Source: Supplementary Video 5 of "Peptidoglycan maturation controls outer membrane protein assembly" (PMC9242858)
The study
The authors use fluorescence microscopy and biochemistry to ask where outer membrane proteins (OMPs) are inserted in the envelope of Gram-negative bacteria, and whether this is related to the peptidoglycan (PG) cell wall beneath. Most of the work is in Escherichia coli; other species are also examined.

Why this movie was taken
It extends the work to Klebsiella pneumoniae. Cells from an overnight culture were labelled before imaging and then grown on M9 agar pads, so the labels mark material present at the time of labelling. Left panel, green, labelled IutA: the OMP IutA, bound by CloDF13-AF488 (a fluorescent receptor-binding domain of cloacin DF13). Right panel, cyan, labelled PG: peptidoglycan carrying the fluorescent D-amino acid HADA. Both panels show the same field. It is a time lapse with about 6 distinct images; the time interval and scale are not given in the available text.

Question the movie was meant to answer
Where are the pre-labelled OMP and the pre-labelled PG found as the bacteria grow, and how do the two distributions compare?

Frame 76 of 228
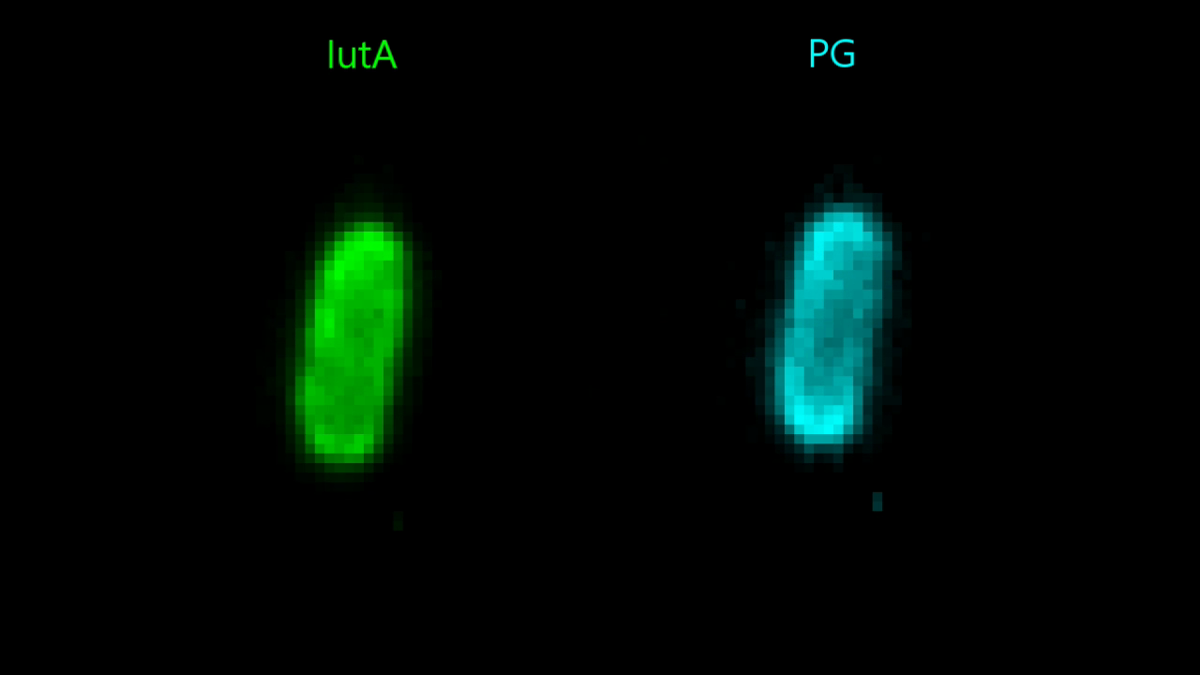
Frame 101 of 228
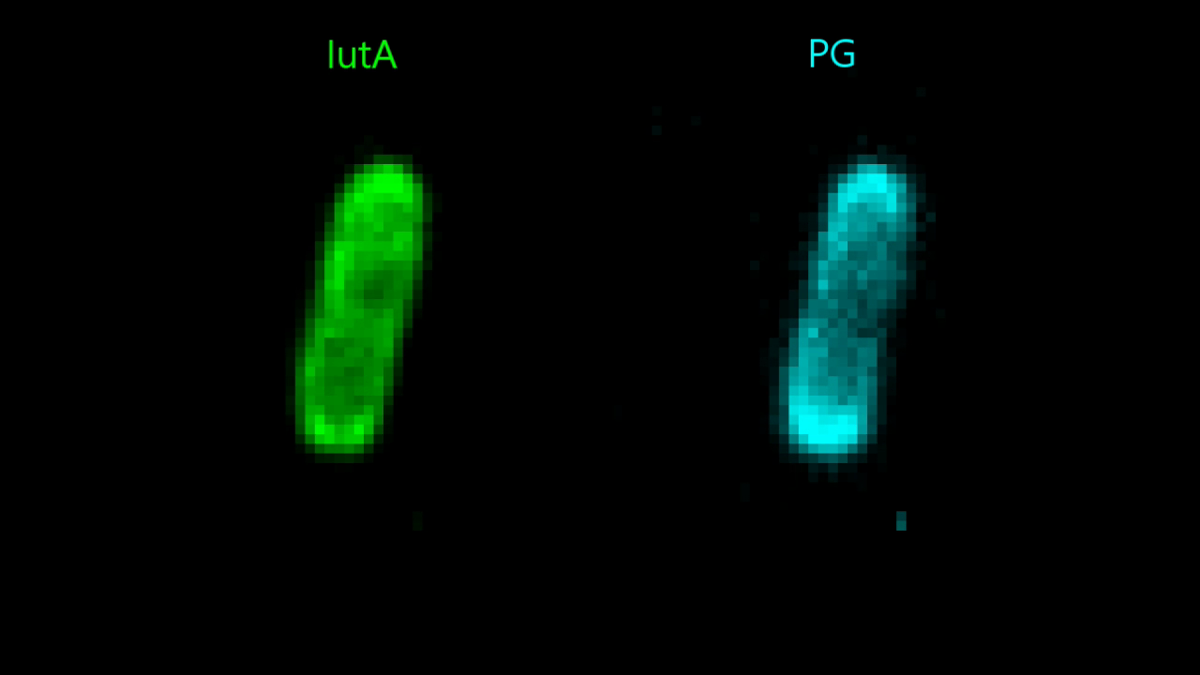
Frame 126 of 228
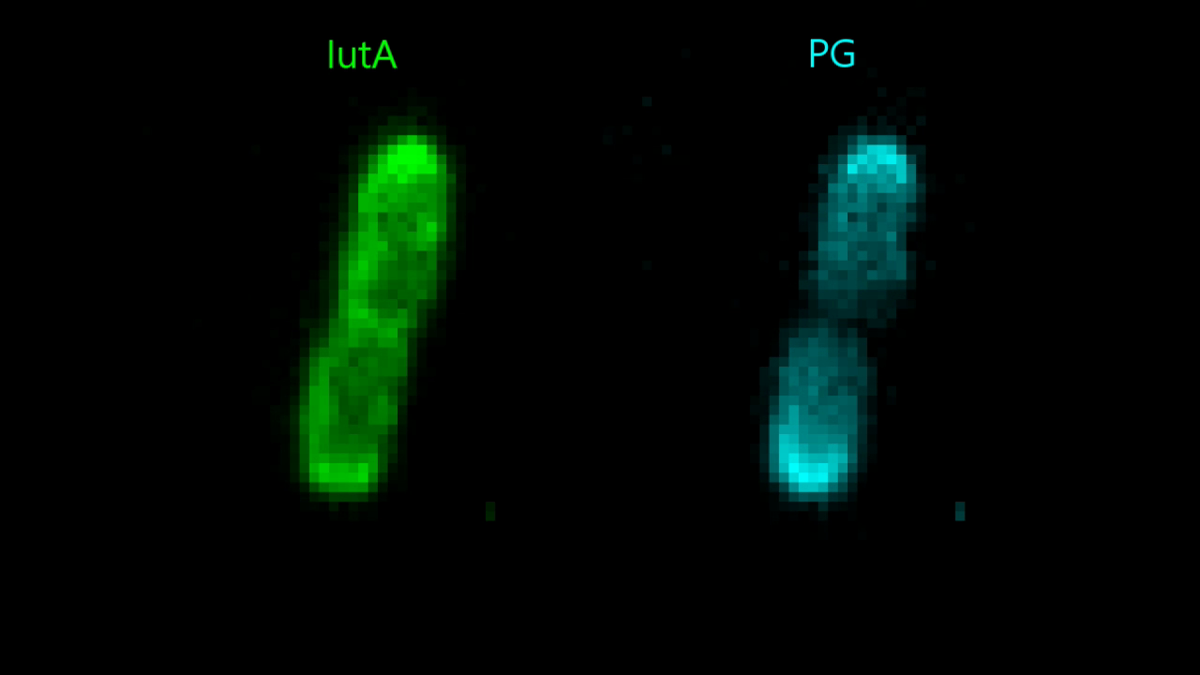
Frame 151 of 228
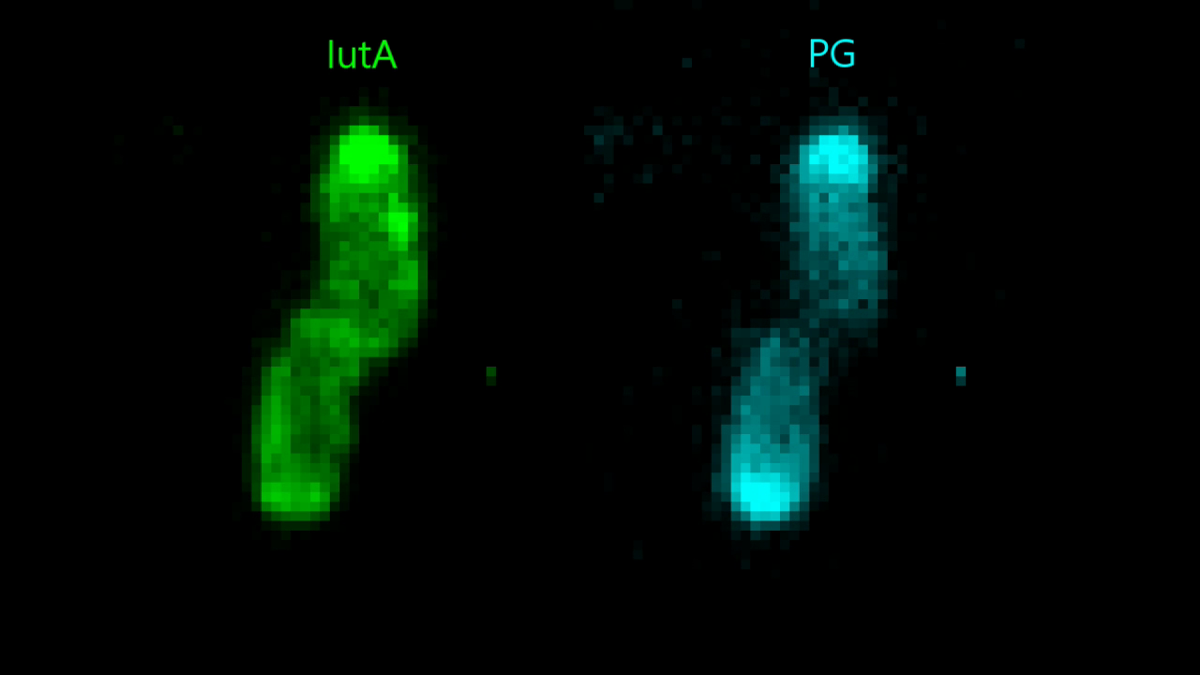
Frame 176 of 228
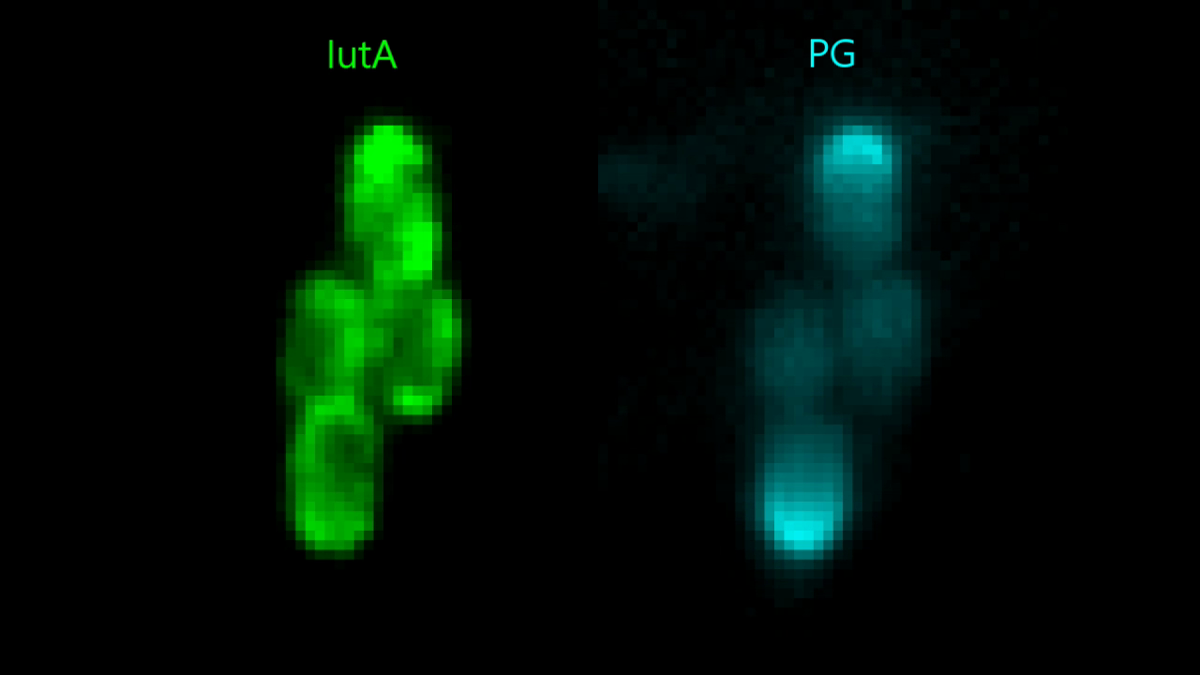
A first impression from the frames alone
A discrete island of old IutA becomes prominent on the side wall and is carried to the second constriction, with no matching old-PG island. Frames: a faint flank spot at frame 126 is about twice as bright as the facing flank at frame 151. At frame 176 it is larger and lies farther from the old pole, next to the new constriction. PG shows only a smooth gradient there. Knowledge: labelled IutA cannot be replenished, and OMPs in E. coli barely diffuse. If the OM only dilutes as new material enters, old patches should separate or stay constant, not become more prominent. Inference: old OMP may be held in a cohesive island that insertion goes around, or islands may merge, so that a side-wall domain behaves like an old pole without old PG under it. A membrane fold at the constriction, cell roll, or rescaled display could also explain it.

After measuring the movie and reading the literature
Old-protein patch stands out, probably by cell roll
In one growing Klebsiella cell a patch of pre-labelled surface protein on the side wall comes to stand out, but it is diluted like the rest of the cell at first, and when it stands out the whole flank gains over the opposite flank, which points to the cell turning rather than to a patch that resists dilution.

First, what could not be tested: there is no z-stack, membrane dye or raw intensity, and only 1 lineage in 1 movie. The tests that would separate roll from a cohesive island cannot be run.

The patch is real. In the half-cell that keeps the brighter old pole, a spot of pre-labelled IutA on the right flank is traceable in 4 of 6 images, from 101 to 176. It keeps the same relative position between old pole and first septum (0.50, 0.49, 0.48) and ends beside the second constriction. On screen it goes from just above the facing flank to 1.8 times brighter at 151; it is clipped at 176.

The images are probably scaled separately, since area rises 2.4-fold with little loss of mean brightness. I therefore divided each by its total IutA signal. The patch then reads 39.1, 29.8, 34.7 and 30.9 at 101, 126, 151 and 176; the facing flank reads 41.7, 31.9, 17.4 and 19.0. From 101 to 126 the patch is diluted like everything else: -24%, against a median of -27% over 24 flank sites. That speaks against an island that insertion goes around.

The contrast appears at one step, 126 to 151. There, 5 of 6 sites on the patch's flank gain share, 0 of 6 on the facing flank do, and 0 of 12 in the other half-cell do. The left/right ratio flips in this half (1.20 to 0.79) but not in the other (1.26 to 1.33). PG in this half moves the same way, though less (1.18 to 1.05). The whole flank changes, as the daughters bend. Roll or tilt of this daughter is the simplest cause; one-sided insertion is not excluded.

Something local may remain. The patch site rises most on its flank (1.19), and its contrast over its own flank goes from 1.27 to 1.47. Uneven dilution would do this and is known: old LamB label in E. coli breaks into puncta as unlabelled material is inserted, and OMPs there are immobile. The reader's premise that dilution cannot raise prominence is therefore wrong.

PG has no peak at the patch at 151, but at 176 it is too blurred to tell.

The paper reports polar displacement of both labels, not this island, in the text and figures examined; its other K. pneumoniae lineage, ED Fig. 5G, has no equivalent. I judge the patch an ordinary, carried-along piece of old outer membrane, its prominence mostly due to viewing angle.

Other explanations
1. Uneven dilution of an immobile patch as main cause (about 25%). For: published for LamB in E. coli; patch 29.8, 34.7, 30.9 while the facing flank falls 31.9, 17.4, 19.0; local contrast over its own flank rises 1.27 to 1.47. Against: no resistance from 101 to 126 (39.1 to 29.8), and the whole flank shifts at 126-151. The facing flank loses 45% while area grows 13%, too much for average dilution.
2. Cohesive island that insertion goes around, side wall acting as an old pole (about 5%). Same evidence against; not separable from rival 1 without new-IutA labelling or bleaching.
3. Membrane fold, or overlap of neighbours at the constriction (about 5%). For: next to the constriction at 176. Against: on an open flank at 101-151. No dye to test.
4. Display rescaling alone (under 3%). For: gain changes and clipping. Against: a common gain cannot flip one daughter's flanks and not the other's; black offsets 0-40 do not remove the pattern.
5. Active coalescence of old IutA (about 1%). For: +16% at 151, disc share 5.2 to 6.3% at 126-176. Against: the rise is shared by the flank, and the later value returns to 30.9.
6. Re-labelling of new IutA (induced in fresh M9) by residual CloDF13-AF488 (about 1%). Raw totals unavailable.

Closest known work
Nearest: PMC3459847 (Ursell 2012), opened. Same: near-uniform old OMP label (LamB) becomes puncta in growth as unlabelled material is inserted in bursts; puncta immobile without growth, carried apart by elongation, kept at poles. Differs: E. coli, covalent label, no PG channel. Left as new: only the species, the protein and a PG channel that is inconclusive, in 1 lineage.
PMC4684144 (review 2015), opened in passages: old OMP islands of about 0.5 um pushed to poles by new insertion; asks what inhibits biogenesis within old islands. E. coli.
PMC11912417 (2025), opened in passages: OMPs and LPS immobile by FRAP, old OmpF and LPS segregate differently. E. coli.
PMC9242858, source paper, opened: polar displacement in K. pneumoniae, no island.
PMC6054660, PMC9629720, PMC5852019, PMC3637615: abstracts only. Searches for K. pneumoniae IutA localisation or old-pole segregation found no other such study.

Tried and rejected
My own first reading, that the patch stays level while its surroundings dilute, rested on frames 126-176 only; adding frame 101 and 24 homologous flank sites weakened it, and I now rank roll first. Hot pixels as an absolute gain standard: too faint and not in all images. PG disc v matched sites: edge- and registration-dominated (ratio 0.1-1.47), cannot decide; flank profiles used instead. Patch enlargement as growth of label: not shown. First pixel crop cut off the cell top and was redone.

